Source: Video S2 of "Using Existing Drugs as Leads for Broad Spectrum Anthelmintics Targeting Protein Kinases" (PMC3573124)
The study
The authors look for protein kinases shared across nematodes, match them to existing compounds listed in DrugBank, and test some of these compounds on the free-living worm Caenorhabditis elegans and on parasitic nematodes.

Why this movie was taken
It is one of the example recordings from the C. elegans screen, to be compared with an untreated-type control recording (Video S1). These worms were exposed to compound 5, K-252a, a kinase inhibitor that is not specific to one kinase; the text says the selected videos were taken at 20 ppm, the highest dose. In the assay about 20 L1 larvae are placed in a microtiter well with 50 µl nematode growth medium, 1% E. coli and compound dissolved in DMSO. Motility is measured at 48 h and the worms are inspected by eye at 72 h, when controls are around adult stage. Single light-microscope view, no fluorescent marker; strain, exact time of filming, frame interval and scale are not stated.

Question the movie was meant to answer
How do the worms move and look in the presence of this compound?

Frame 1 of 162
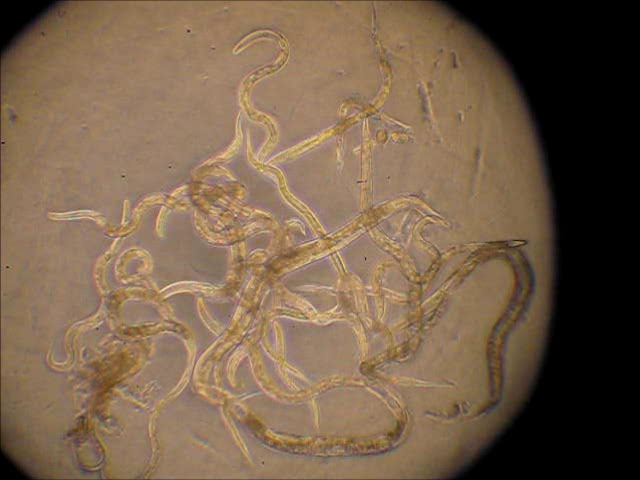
The system is a group of *C. elegans* larvae or young adults lying in liquid with bacterial food and K-252a. Each worm is a pressurised tube of cuticle and hypodermis lined by four strips of body-wall muscle. Excitatory cholinergic and inhibitory GABAergic motor neurons normally make the dorsal and ventral muscles contract alternately, so bends travel along the body and the worm thrashes. The pharynx pumps in bacteria, and the intestine stores the nutrients in granules. K-252a, a staurosporine relative, competes with ATP in many kinases, including PKC and CaMK-family enzymes in other systems, so it could disturb transmitter release, muscle contraction, feeding or growth. The movie asks which of these effects show up as altered movement or appearance.

The worms lie entangled, with bodies crossing in a dense mat beside a granular clump, probably bacteria and debris. Several hold deep bends or loops, but one frame cannot tell a passing swimming bend from a fixed, contracted posture. Body outlines are smooth and granular intestinal contents remain visible, so most animals have not obviously disintegrated. The thickest worm, with a dark intestine, is more than twice as wide as the most slender. Since the assay begins with L1s, uneven growth is possible, but a few smooth oval bodies beside the upper worms look like eggs, so newly hatched offspring could also explain the small animals. Viability must be judged from movement.

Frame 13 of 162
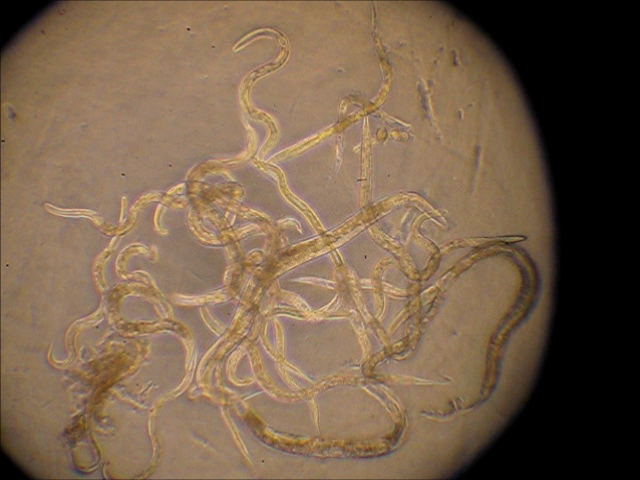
Some worms still have working nerve-muscle circuits, but activity is local and patchy rather than whole-body thrashing. One pale body end projecting from the central tangle straightens, flicks sharply to the opposite side, then swings back. Such a quick reversal implies that opposing muscle strips can still contract and relax in turn. The end lacks dark gut granules, so it is probably a head, where dedicated motor neurons can drive bending independently of the trunk. A neighbouring small worm opens its tight curl into a hook, and the looped worm above slides and reshapes within its knot, so these bends are not rigid contractures.

The hooked worm at the edge of the group and the thick, dark-gutted worm below barely change, and no animal swims away. K-252a may be depressing locomotor drive or muscle output, but entanglement could also explain this, and so could a normal quiet spell: in other work, untreated *C. elegans* in liquid alternate between swimming and quiescence (PMC2834598).

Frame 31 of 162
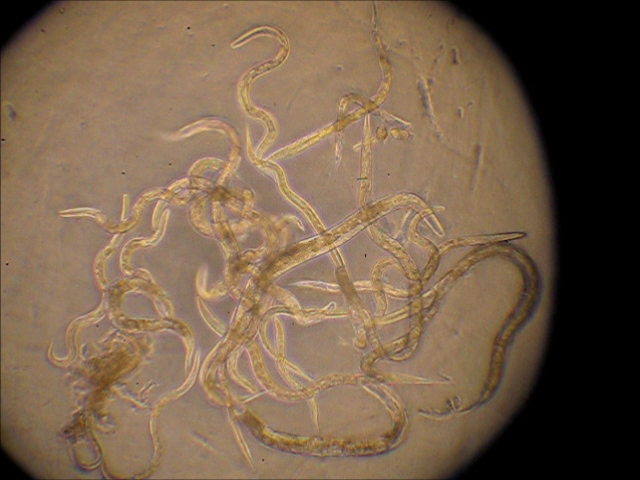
Head-like body ends keep bending while most trunks stay parked, so the worms still produce muscle force but rarely turn it into travel. The worm emerging from the top of the knot rolls its free end steadily into a deep hook, then reopens it more quickly, its tip blurring as it swings outward. One side probably shortens progressively before relaxing as the opposite side takes over. Below it, the pale end noted earlier reverses repeatedly and finishes curled sharply upward, which argues against paralysis in that animal. The small hooked worm uncurls further and reaches alongside a neighbour's tip.

The S-shaped worm and both thick, dark-gutted worms hold nearly the same posture. In untreated *C. elegans* in liquid, bends usually sweep the whole body rhythmically. This pattern could mean that K-252a weakens trunk drive or bend propagation while sparing head circuits, but tangled neighbours could also pin the trunks.

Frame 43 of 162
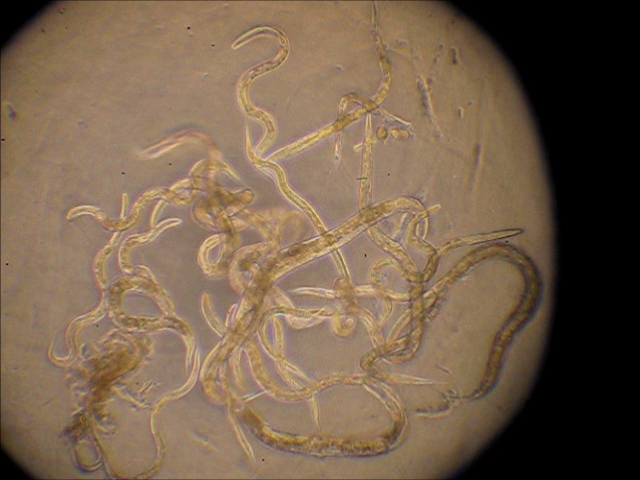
Bending now spreads from the free ends into a trunk, so at least one entangled worm can still recruit muscle along much of its body. The pale end that had curled upward keeps bending the same way, closes into a ring and holds it. Its inner-side muscles probably stay shortened while the opposite side fails to take over promptly. Then the coils of the central knot shift together in a late, abrupt, blurred movement, and the end emerging from the top is carried outward. Activity therefore seems to come as a hold followed by a burst, though overlapping bodies hide whether one worm moves or drags its neighbours.

Elsewhere, a tip at the edge of the group bends into a hook, another swings sideways, and one end beyond the thick worm curls up. The S-shaped and dark-gutted worms stay still. My suggestion of spared heads and weak trunks was too simple: drive may instead be intermittent and differ between animals. K-252a or entanglement could produce this.

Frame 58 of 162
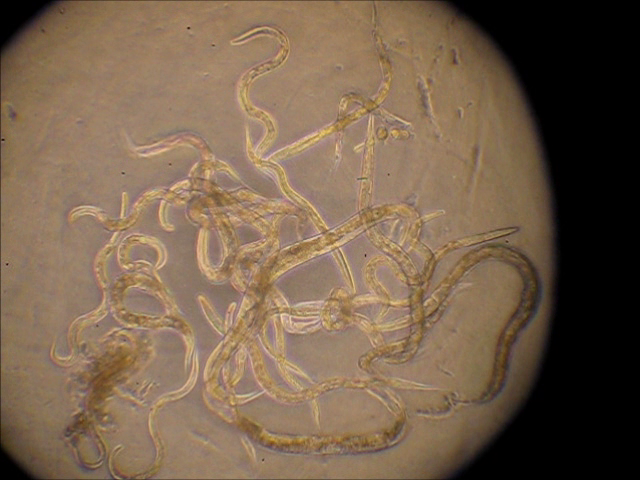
The animals have passed from a brief burst into slow, graded bending. The knot's abrupt shift is over almost at once, and the ringed worm then opens steadily into a longer loop, so its inner-side muscles can still let go and the hold was not a fixed contracture. Over the same period the small worm that had uncurled bends its end the other way, first into a hook and then nearly into a circle. A coiled end to the right of the thick worm also slides and tightens around its neighbours.

Reversible bends without rhythmic alternation suggest that the muscle still works but is poorly coordinated, perhaps because excitation and inhibition switch sides slowly. K-252a acting on kinases in neurons or muscle could do this, but so could the drag of entangled bodies. The S-shaped worm and both dark-gutted worms keep their postures, so activity remains uneven between animals, and no worm leaves the group.

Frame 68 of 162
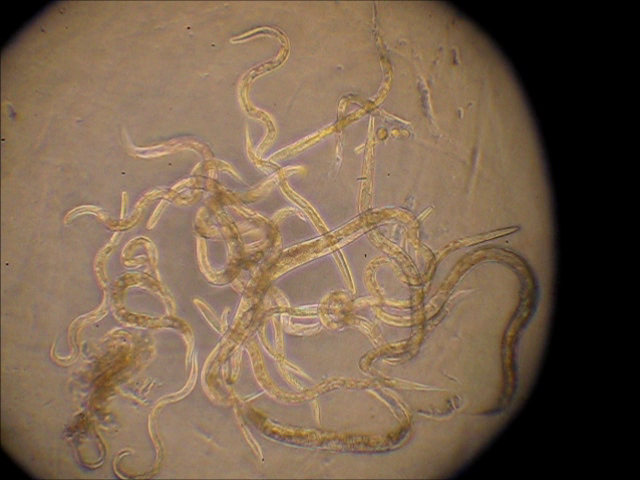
The nerve-muscle system is still producing reversals at worm ends, so slow side-switching is not a general defect. A pale end pushes out from the top of the knot, sweeps across its slender neighbour, then flexes its tip downward and back upward within a few frames. At the outer edge of the group, a hooked tip straightens and bends again. Both imply that opposing muscles can exchange contraction and relaxation promptly, which weakens my earlier idea of uniformly slow switching.

The small worm beside the knot does the opposite: its near-circle gradually tightens into a compact curl, probably because muscle along one side keeps shortening without an opposing bend. The central coils rearrange too. The large outer worm, parked until now, begins to draw its tapered tail away from a fleck of debris and outward. This movement starts at the free tail, which touches no other worm, and only later reaches the middle of the trunk, so the worm's own muscles probably drive it. The lower thick worm and the S-shaped worm stay nearly still.

Such different behaviour side by side fits patchy or intermittent locomotor drive. K-252a could cause it, but entanglement remains an alternative; no animal converts these bends into escape.

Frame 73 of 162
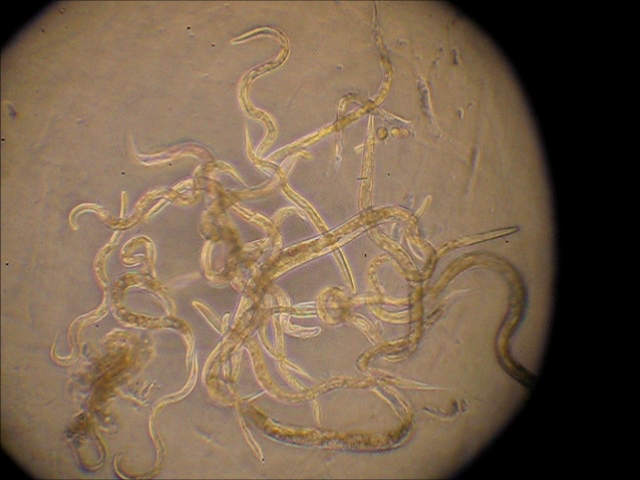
The large dark-gutted worm at the outer edge of the group now bends along its trunk under its own muscle. Its free rear half first hung below a single broad arch with the tapered end turned inward; over about five frames that end swings outward, beyond the lit field, while the mid-body draws in, leaving an S-shape. Two opposite bends on one body mean that dorsal and ventral muscles are contracting in different segments. The movement that began at the tail now sweeps through the mid-trunk toward the group, and this part of the worm touches no neighbour, so passive dragging is an unlikely explanation.

In the knot, a pale end slides out toward the small curled worms as the central loop narrows, so probably one worm is threading forward through its own coils. The end emerging from the top straightens, then flexes its tip again.

Trunk drive therefore persists, at least intermittently, under K-252a. The bend is slow and single, not rhythmic thrashing, while the S-shaped worm above and the thick worm below remain parked.

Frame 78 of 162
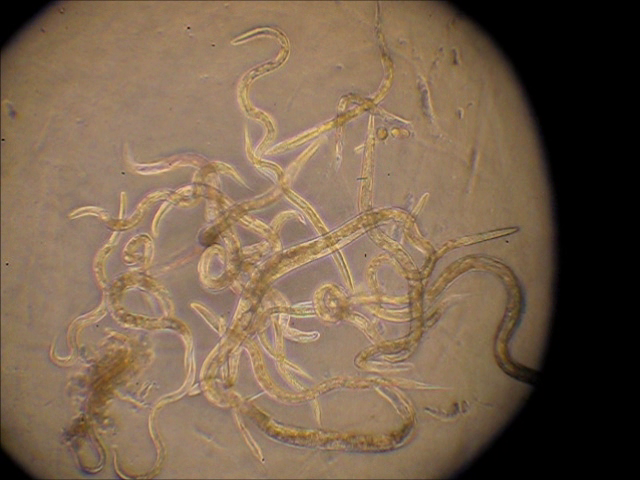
A burst of muscle activity runs through the central knot and stops almost at once. The worm reaching toward the S-shaped animal had a curved front and a hooked tip. Within about two frames, while only the knot blurs, its hook opens into a long straight taper and its trunk swings into a diagonal line. The inner-side muscles of the hook probably relaxed as the opposite side shortened. The trunk now ends at a sharp, dark bend, probably where the body turns up or down through the liquid and is seen nearly end-on. The neighbouring ring moves clear and rounds out, perhaps pulled by the same movement.

The new shape then holds with little change, which supports the hold-and-burst pattern noted earlier. At the left, a hooked tip straightens, and the small curled worm stays tight. The big worm at the outer edge keeps its S-bend without passing it along, and the thick worms barely move. K-252a could be interrupting rhythmic drive, but tangling could also damp it.

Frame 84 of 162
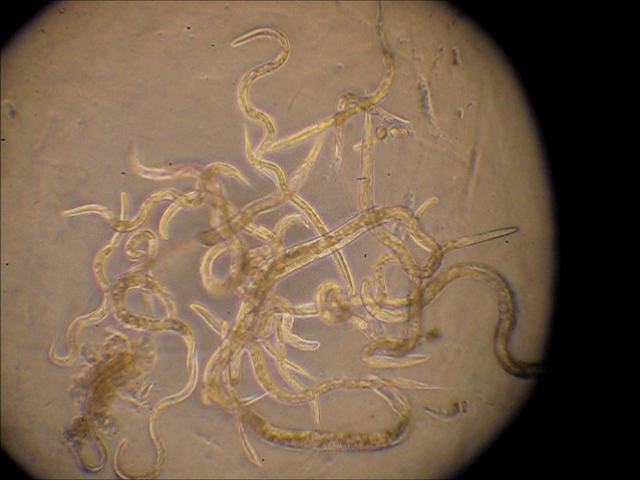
The worm that straightened during the last burst does not rest in its new shape: its muscles now run one full reversal. A clear, rounded structure behind the pale tip, probably a bulb of the pharynx, marks this end as a head. It first flexes to one side, then within about a frame tips out of the focal plane and is seen almost end-on, and finally swings to the other side, ending upright with the trunk behind it gently curved. Opposing muscle strips must have traded contraction promptly, and the turn in depth shows that the head is free to move in the liquid.

The ring beside it widens, either by its own relaxation or by its neighbour's pull. The tightly curled small worm loosens, so that curl was not a fixed contracture. Near the large outer worm, one end disappears and a dark blurred spot appears, possibly a tip turned end-on, while another tip forms a hook. The lower thick worm's trunk stays put, but a small pale tip beside it, probably its head, draws back under the crossing body. The S-shaped worm stays parked. Under K-252a, bends still arise and reverse but do not build into sustained thrashing; entanglement remains an alternative.

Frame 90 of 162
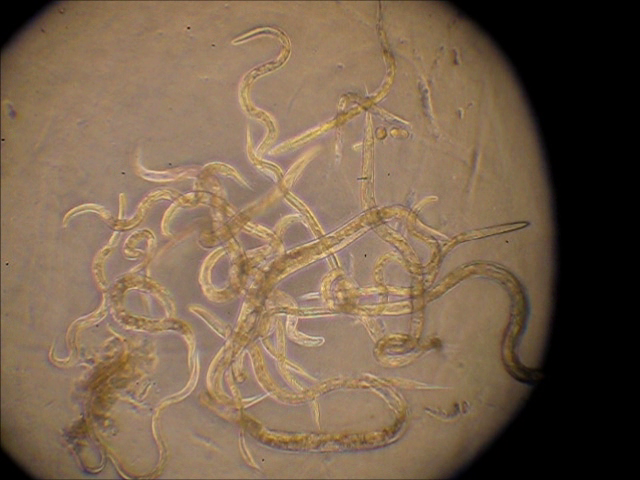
A muscle burst now works through the junction where the large outer worm enters the group. The curved, hook-like bodies there blur and, within about two frames, extend into two nearly parallel, straight lengths that then hold. At the same time the large worm's free trunk is carried outward with its S-bend largely intact, and the pale end beside it shifts the same way. One likely reading is that the worm's inner-side muscles let go while the opposite side shortened, and the straightening body pushed its own trunk out; crossing bodies hide which worm led.

Nearby, a loose end draws into a closed coil, and the slender tip crossing the centre is no longer visible beyond the knot. The end at the top of the knot hooks, then reopens with renewed blur, while a tip on the opposite side curls slowly. The lower thick worm's pale front end slides out from under the crossing body and sways, its tip blurring as it leaves the focal plane, although the dark-gutted trunk behind it stays put.

This again fits hold-and-burst activity: muscle output is substantial but does not repeat as rhythmic thrashing. K-252a or tangling could explain that. The S-shaped worm stays parked.

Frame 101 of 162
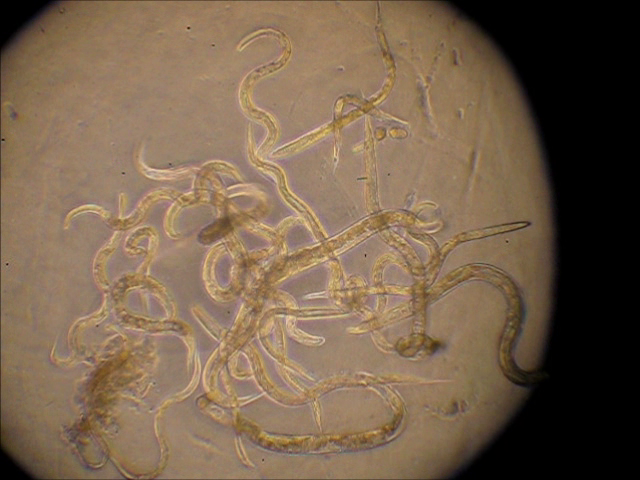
The pale end that last swung upright now bends the other way and keeps going, so its muscles run a large but one-sided contraction. From nearly straight it draws progressively into an arc, then a hook, and its tip folds back over its own body before the loop roughly holds. Shortening along the inner side probably continues because the opposite side does not take over during this interval.

Near the large outer worm, the two straight lengths separate late: a blurred end swings out from behind them, then part-way back within a few frames. This end appears continuous with the large worm, which suggests it is that animal's other end and can reverse quickly even though its outer trunk stays S-shaped. The neighbouring coil tightens, and a small tip above curls into a hook.

Two worms that looked parked move at one end only. The S-shaped worm's free hook deepens slightly. The lower thick worm's pale front turns through the liquid until its tip is seen end-on as a dark round spot, while its dark-gutted trunk holds. Under K-252a, then, contraction persists but stays uncoordinated, though entanglement may contribute.

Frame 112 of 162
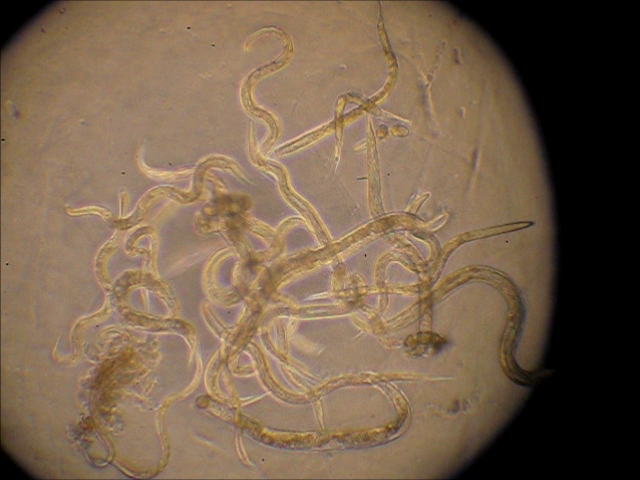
The folded worm at the top of the knot keeps contracting one side of its body, so its loop has not settled as I suggested last time. Its pale loop narrows steadily and darkens as it merges with the neighbouring blurred end, forming a compact coil that seems to rise or sink out of the focal plane. Sustained inner-side shortening would explain this, although other bodies in the stack hide how much belongs to one worm.

The probable inner end of the large outer worm bends quickly across, then draws back and curls its tip, while that animal's outer trunk keeps its S. A burst then breaks the slow phase. Within the last few frames, the curled end below the junction, steady until then, smears as it flicks, and the arc beside the coil also loses its outline. Elsewhere muscles release: the hooked tip at the group's edge straightens, and a ring near the large outer worm opens into an upright tip.

The S-shaped worm and the lower thick worm change little beyond a slight shift shared by the group. Under K-252a, contraction and relaxation both persist, but unsynchronised between ends and animals; tangling could contribute.

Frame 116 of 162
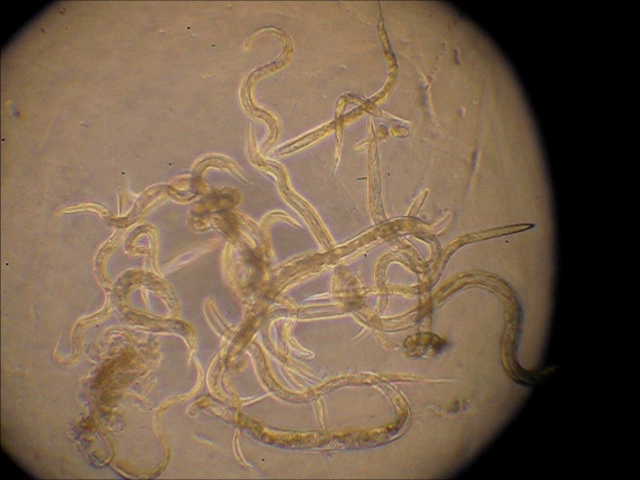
The burst in the knot ends quickly, and its muscles settle into new postures instead of starting a rhythm. The flicking end below the junction is sharp again within about a frame and then holds a bent, hooked tip. Beside the compact coil, a curved length smears, then lies straighter along the trunk, leaving an arched tip free. The neighbouring ring narrows more gradually, either through its own shortening or because the stacked bodies press on it.

Another burst follows at the upper edge: a pale hooked end blurs, sweeps down and comes to lie across its wavy neighbour. Opposing muscles there probably traded contraction, although its base is hidden.

The lower thick, dark-gutted worm moves its front end again: the rounded, end-on tip tilts back into view and opens into a small hook while its trunk keeps its shape. Local end bending without trunk recruitment fits weak or intermittent drive under K-252a, though entanglement could also restrain this worm. The S-shaped worm stays still.

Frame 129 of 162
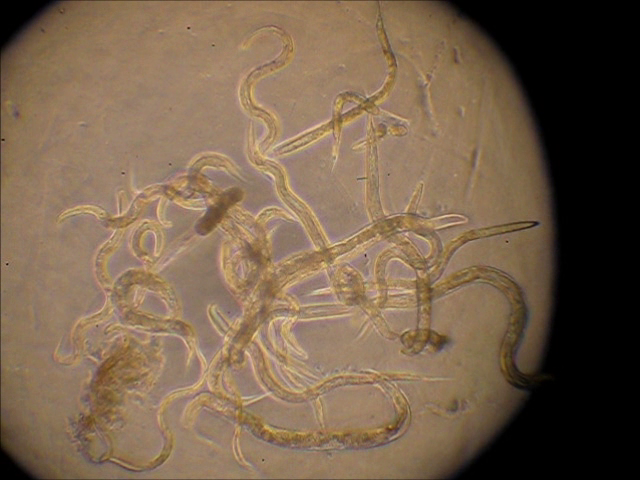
The worms' muscles combine slow, sustained bending with one short burst. In the compact coil, the lobes draw together slowly and then, late in the interval, merge into a smooth dark bar lying across the trunk. The coiled body has probably tilted so that it is seen edge-on; continued one-sided contraction could do this, but so could a push from neighbours.

The lower thick worm's end recruits more muscle than the small hook I described: it lengthens outward, then arches into a broad hook, although the dark-gutted trunk behind it stays put. Near the large outer worm, a curled tip straightens steadily. That worm's own arch blurs briefly mid-interval, after which its inner portion lies straighter and its outer trunk bends more deeply, so the trunk can still change shape quickly.

A small hook beside the knot closes into a ring, while the S-shaped worm hardly moves. Under K-252a, contraction and release persist without a shared rhythm or escape; entanglement could also limit them.

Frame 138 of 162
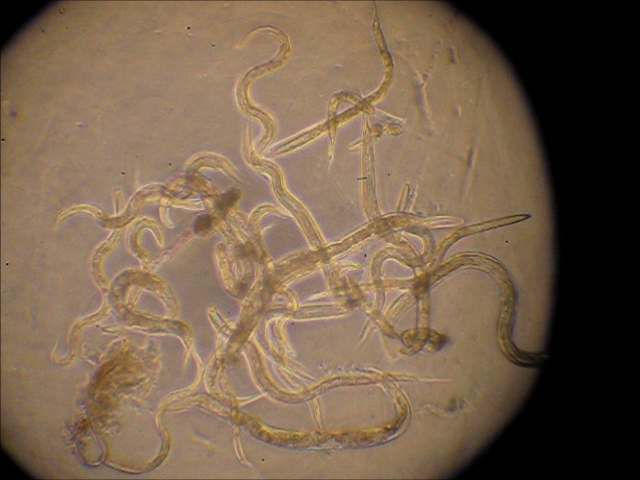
The large outer worm fires another brief trunk burst. Its arch blurs, and on the far side of the crossing body a length swings from nearly horizontal to a diagonal at the same time. That shared timing supports my earlier guess that this length is the worm's other end. Within about two frames the trunk is sharp again with a rounder arch and then holds, while the inner tip keeps bending and smears as it turns the opposite way. Muscle drive therefore reached much of the body, then persisted only at one end.

Elsewhere, release dominates. The ring beside the knot reopens to a hook, the lower thick worm's hooked end straightens against its neighbour, and a tip emerges from the coil near the large worm. The dark bar gradually parts into two lobes, probably loop sides seen nearly end-on as the coil loosens or tilts, so it was not a locked contraction. The S-shaped worm stays parked. Without sustained rhythm, K-252a and entanglement both remain possible explanations.

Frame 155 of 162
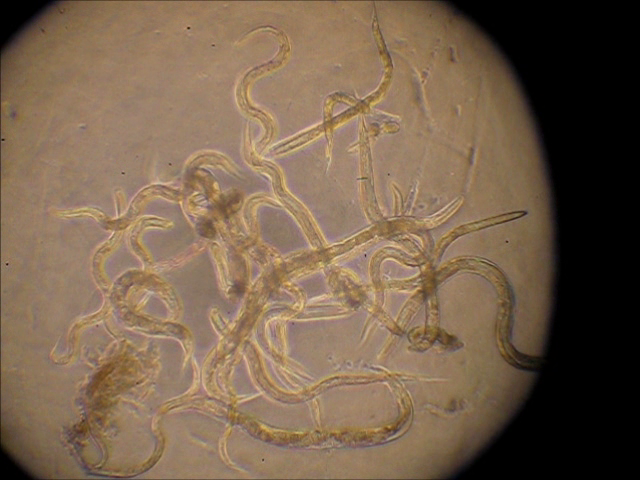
The worms' muscles mostly release held bends here, with one brief burst in the knot. The hooked tip at the group's left edge does both: it first curls tighter, then reverses and straightens within about six frames, its tip drifting out of focus, so opposing muscles there still trade contraction. The hook beside the knot, which had just reopened from a ring, keeps opening until it is almost straight; its inner-side muscles relax, probably as the opposite side shortens. Just beneath the knot's upper arch, a pale end extends sideways, then within about three frames is gone among crossing bodies as the arch draws into a steeper loop. The ring below narrows at the same time, so one movement may have displaced both.

The probable inner end of the large outer worm sweeps outward and then back, while its outer trunk stays arched: drive again reverses at one end without recruiting the rest. A pale end of a thick worm crossing the group slowly bends upward. The S-shaped worm remains parked. Contractility clearly survives K-252a exposure, but whether the compound or tangling disrupts rhythm needs comparison with the control.

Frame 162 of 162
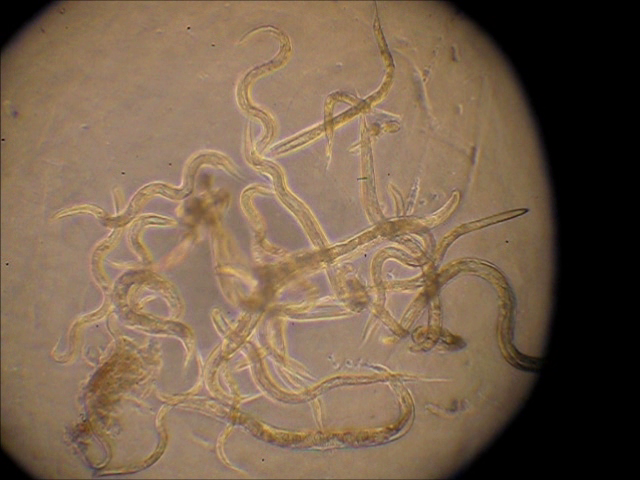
The movie ends in the middle of another muscle burst, this time in the knot and the thick worm crossing it. At first only slow bending continues: that worm's pale end hooks further upward, and the end beside the knot straightens toward the coil. Then, within the last two or three frames, the coil draws into a compact, dark cluster and the bodies below it smear and bow downward. The thick worm's mid-trunk blurs and its smooth curve becomes a sharper bend, while its outer half stays in place. Its own trunk muscles may have contracted there, but the moving knot could equally have pulled it.

The arch above the coil comes clear as one smooth wave continuous with the worm to its left. The S-shaped worm and the lower dark-gutted trunk remain parked.

Overall, these K-252a-treated worms are alive and contractile where they move, with patchy, intermittent activity and no sustained thrashing or escape. The study's control recording shows worms that are tangled too, yet far more of their bodies keep moving, so tangling alone is a poor explanation. The frame intervals are not stated and each recording shows one field, so this supports a compound effect on motility without proving it or naming the kinase.

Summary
Each worm moves when motor neurons make opposing strips of body-wall muscle shorten and relax in alternation against a pressurised body. Times are frame numbers because the interval is unstated. Worms began entangled (1), and their free ends soon flicked and hooked (13–31). One end closed into a ring while the knot shifted abruptly (43), and the ring then reopened (58), so this bend was not a fixed contracture. The large outer worm started to move from its free tail (68) and bent its own trunk into an S (73), making passive dragging unlikely; it had largely kept that shape by 162. Short bursts followed in the knot (78) and where that worm joins the group (90). One head reversed fully (84), then folded one way (101) into a compact coil (112–116) that later loosened (138). The lower thick worm moved only its front end, which slid out (90), turned end-on (101), hooked (116–129) and straightened (138). Late frames mixed releasing bends (155) with a final burst (162). The S-shaped worm held almost one posture throughout, apart from small changes near its tip. No worm left the group.

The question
Several worms move locally and intermittently: ends hook and reverse (13, 84), trunks occasionally bend (73, 138), and bursts stop quickly (78, 90, 116). None shows sustained thrashing or escape, and some hardly move (the S-shaped worm in 1, 58, 84, 116 and 162). The moving worms are alive; the still ones could be quiescent, paralysed or dead. Bodies look mostly intact but differ greatly in width. The control recording (Video S1) is the useful comparison. Its worms are tangled too, and some there also hold bends, but others sweep through the field and in and out of focus. On average about eight times more of the image changes from one frame to the next in the control, and only about 9% of the area occupied by worms stays nearly still, against about 41% here. K-252a-treated worms therefore look less motile, and tangling alone is a poor explanation. The frame intervals are unstated and there is one field of each, so the size of the effect is uncertain, and neither movie shows which kinase or cell is responsible.

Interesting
1. Worms stay tangled while generating force. The control worms tangle as well, so the compound need not cause it; crowding or bacterial clumps are likelier reasons. What differs is how much the tangled bodies move. Film single treated and vehicle-only worms at a known frame rate, then regroup them.

2. Ends bend more often than trunks, but trunk bursts in the large worm (73, 138) show its trunk is not paralysed. Drive may be intermittent, or bends may propagate poorly. In other work, untreated *C. elegans* in liquid alternate swimming with quiescence, and the kinase PKG (*egl-4*) promotes the quiet state (PMC2834598). Blocking PKG alone would then predict less quiescence, so the stillness here would need another target or general toxicity. My confidence is moderate for the pattern and low for the cause. Image calcium in motor neurons and muscle of isolated worms, and use optogenetic muscle activation to test contractility.

3. Slender and thick worms coexist, and a few smooth oval bodies lie beside the upper worms (1, 90, 150). Their shape, nearly twice as long as wide, suggests eggs. Worms of very different sizes also share the control well, so a second generation is at least as likely as growth slowed by the compound. The size difference is clear, but my confidence in either explanation is low. Follow individually housed, synchronised L1s, staging gonads and counting eggs at higher magnification.

